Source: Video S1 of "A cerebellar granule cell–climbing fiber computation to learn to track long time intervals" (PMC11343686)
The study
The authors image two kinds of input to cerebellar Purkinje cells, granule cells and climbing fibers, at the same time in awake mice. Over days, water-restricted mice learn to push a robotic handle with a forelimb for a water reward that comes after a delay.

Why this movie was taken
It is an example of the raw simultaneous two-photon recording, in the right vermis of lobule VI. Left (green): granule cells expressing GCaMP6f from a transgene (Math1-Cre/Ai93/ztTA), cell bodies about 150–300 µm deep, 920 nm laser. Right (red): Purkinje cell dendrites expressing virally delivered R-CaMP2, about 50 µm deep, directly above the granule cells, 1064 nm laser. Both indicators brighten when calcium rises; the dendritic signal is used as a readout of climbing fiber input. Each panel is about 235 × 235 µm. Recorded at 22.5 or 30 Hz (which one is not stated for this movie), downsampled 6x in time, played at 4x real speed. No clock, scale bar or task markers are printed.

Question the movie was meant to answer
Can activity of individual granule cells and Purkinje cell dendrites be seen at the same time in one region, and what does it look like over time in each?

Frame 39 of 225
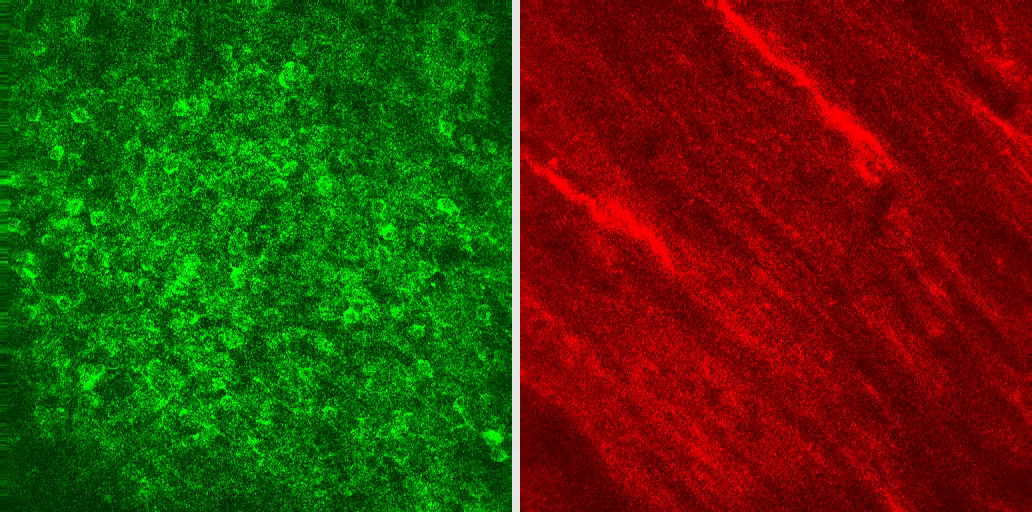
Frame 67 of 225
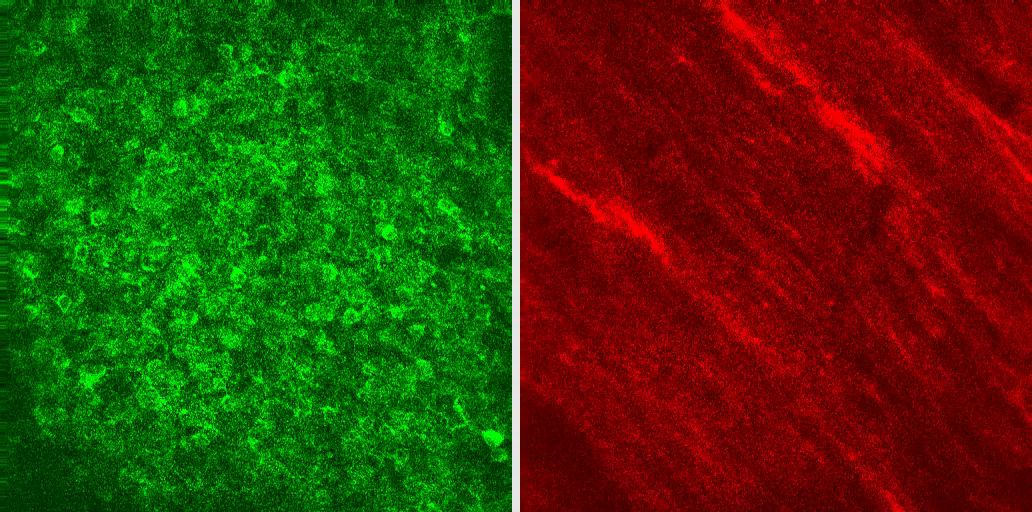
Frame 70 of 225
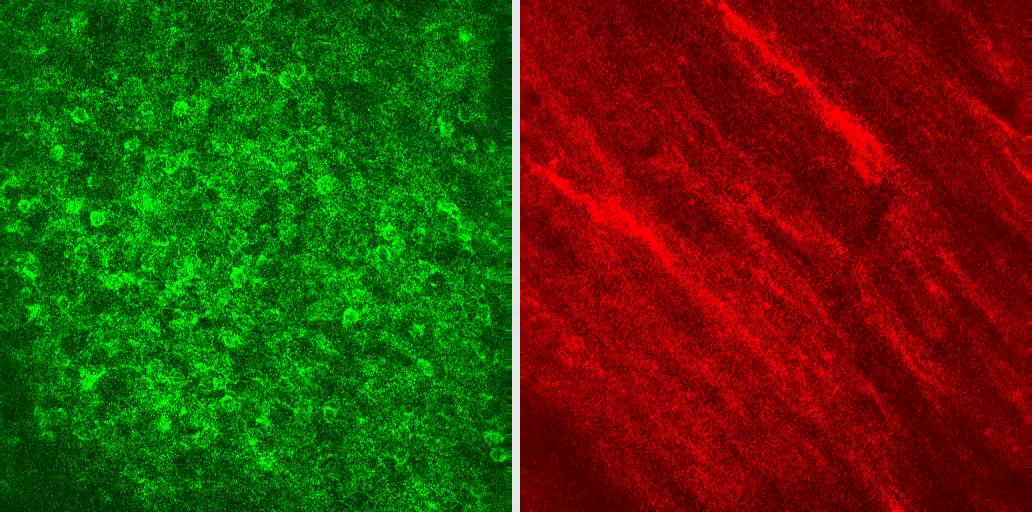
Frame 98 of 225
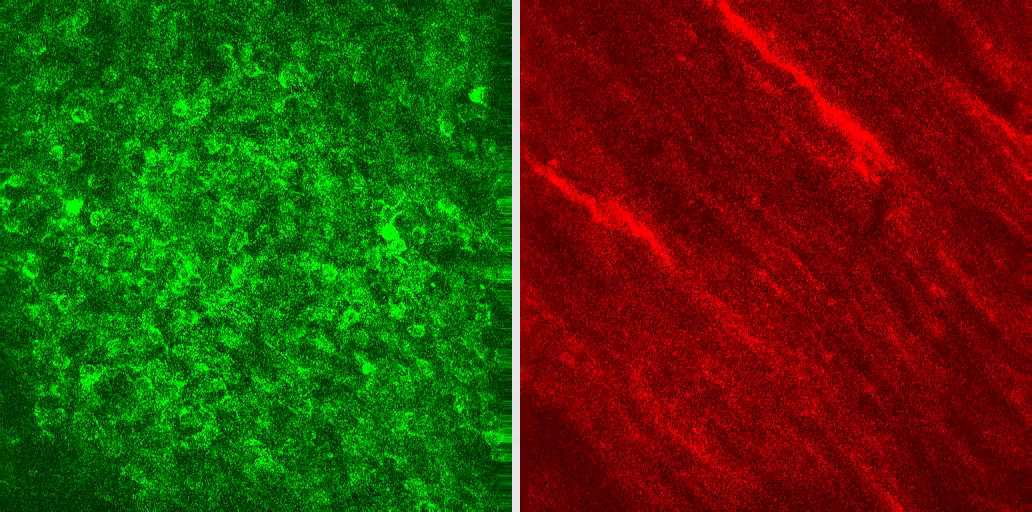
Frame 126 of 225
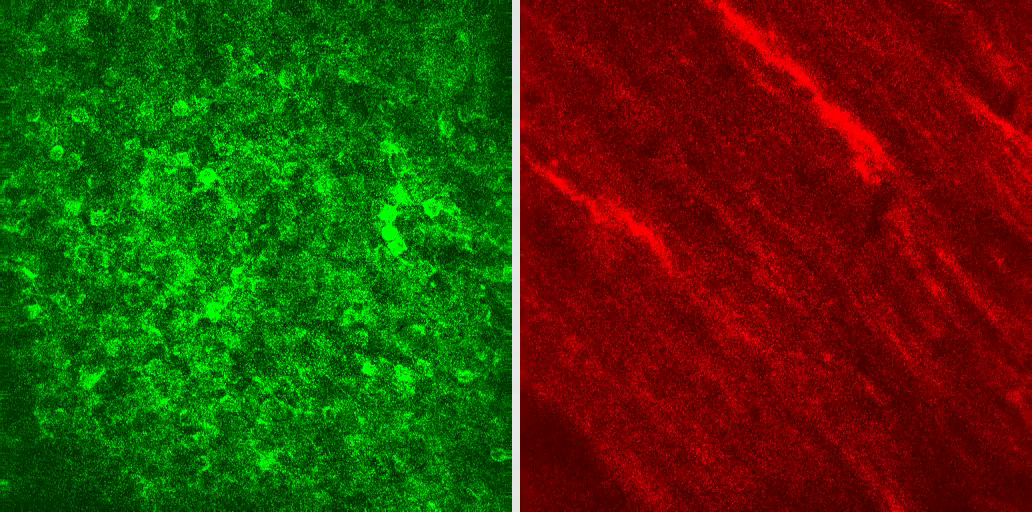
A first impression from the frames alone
Granule ensemble bouts tend to begin just after shared climbing fiber events, but most such events bring no bout. Seen in frames: by my running count, 8 of 10 ensemble onsets came 0–3 movie frames after a broad R-CaMP2 rise, against about 4 expected by chance. Frame 148 shows the cluster lighting at the dendritic peak, and 152 shows the full bout as the dendrites fade. Yet 16 of 24 broad rises had no onset in that window, including those at frames 9, 40 and 138, so event size alone does not predict a bout. Established knowledge: climbing fibers and mossy fibers arise from different nuclei but can carry related sensorimotor signals. Inference: a common behavioral trigger could start both, with mossy fiber drive lasting longer. Slower granule onset or sampling could also create the lag. The sample is small and the count was made by eye.

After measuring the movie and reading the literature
Granule cell surges often follow shared climbing-fiber events
In one recording of about a minute, 13 of 16 sudden rises of a granule cell group came within about a second after a broad climbing-fiber event in the Purkinje cells above, but bouts starting from quiet did not show this clearly, and about half of the events brought no such rise.

In this recording a granule cell group, a tight cluster plus scattered cells, lights up in bouts of seconds. Above it, Purkinje dendrites show brief broad rises read as shared climbing-fiber input. The reader proposed that bouts tend to begin just after these rises and that most rises bring no bout.

Two results narrow this. Of the eight bouts that start from quiet, only five fall 0–3 frames after a red peak (chance 3.2, p=0.16). The effect comes from eight rises out of an already raised level, all eight of which follow an event. And about half of the events, 10 to 13 of 23, lack an ensemble rise, so 'most' depends on threshold.

What survives is a loose coupling. Thirteen of 16 ensemble rises follow a broad event within 0–3 frames, against about 6 expected, and rises do not cluster before red peaks. This holds across red-event thresholds and in both halves of the movie, though a start-to-start comparison in a -1..2 window does not reach significance (9/16, p=0.11). A lag-scanned cross-correlation exceeds its null; its signed-derivative version does not. The ensemble is 55 of 150 ROIs; the other 95 show only a weak version. Motion and crosstalk are unlikely causes, although residual motion in red is slightly higher at granule rises.

Event size does not predict a rise. Yet the largest event, frame 9, recruited 22 other granule ROIs, and frame 23 fell in a bout already under way. A missing ensemble rise is not missing granule input.

The lag is one to two frames, about 0.2–0.5 s at the two rates given in Methods. Near frame 148 the signals rise almost together. Indicator kinetics could supply part of the lag, so order of spikes is not shown.

Cause is untested. My best guess is a shared behavioural trigger giving a short climbing-fiber volley and longer mossy-fiber drive, as the paper's movement-aligned averages suggest (Fig 3K,L; text). This movie has no task record, the other two movies have no imaging, bout endings are not tied to climbing-fiber events, and the quiet-start result does not help.

Fig S1H plots the session-wide cross-correlation. Its legend says granule activity leads; this movie leans the other way, but the axis label is ambiguous and this is one field. Earlier work saw both signals rise with locomotion. This is a modest, unreplicated case of a known coupling.

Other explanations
Percentages are for the main cause of the apparent order. 
1) Indicator kinetics and granule build-up turn simultaneous inputs into a lag: about 22%. For: 0.2–0.27 s frames; near-simultaneous rise near frame 148. Against: crude deconvolution still leaves +1/+2 frames. 
2) Chance in a short record with a post-hoc window: about 10%. For: quiet starts p=0.16; start-to-start -1..2 window p=0.11; signed derivative p=0.13; onsets not independent. Against: robust to red threshold, rise threshold, both halves and a lag-scanned null. 
3) Motion, focus or crosstalk: about 3%. For: red residual motion slightly higher at granule rises (p=0.03). Against: residuals at most about 0.2 px, no higher at red events; inactive green correlates 0.13 with red and changes -1% to +2% at the largest red events; red events form differing parasagittal bands. Inactive green does follow the ensemble (r=0.7), so neuropil light may widen the ensemble. 
4) Climbing fibers help drive the granule rises, or parallel-fiber input makes part of the red: about 5%. No direct test; red at baseline during late bouts speaks against the second.

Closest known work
Nearest: PMC11343686 (source, opened). Same preparation; averaged CF burst then granule rise at movement, and a session-wide cross-correlation. Left as new: a single-recording count of ensemble rises after broad CF events, and of events left unfollowed. 
Nearest outside it: PMC3411825 (Ozden 2012, opened passages): locomotion raises granule activity and Purkinje dendrite co-activation. Differs: locomotion, lobule IV/V; I found no simultaneous two-depth recording in the passages read. 
PMC10492837 (opened passages): clustered CF signals carry lever, lick and reward; no granule imaging. 
PMC12889654 (opened passages): granule and CF responses around dopamine reward; no such test in the passages read. 
Abstract only: PMC7363865 (touch signals converge on granule and Purkinje cells), PMC11255392 (zebrafish granule vs olive responses).

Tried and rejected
Quiet-start bouts only: 5/8, p=0.16. Start-to-start -1..2 window: 9/16, p=0.11. Signed derivative cross-correlation: p=0.13. Event-triggered ensemble level exceeds the pointwise null only at +2 frames (2.07 vs 1.94). Onset-aligned red exceeds its pointwise null only at 0 and +1 and equals it at -1. Extra ensemble ROIs per event (9.9) stay within the null (97.5% = 11.0), while other ROIs exceed it (11.0 vs 9.7). CF events and falls: 5/14 vs 5.5. Event size: p=0.98. Edge black-fill as movement proxy gave no signal, and edge brightness follows active cells. First motion script failed.

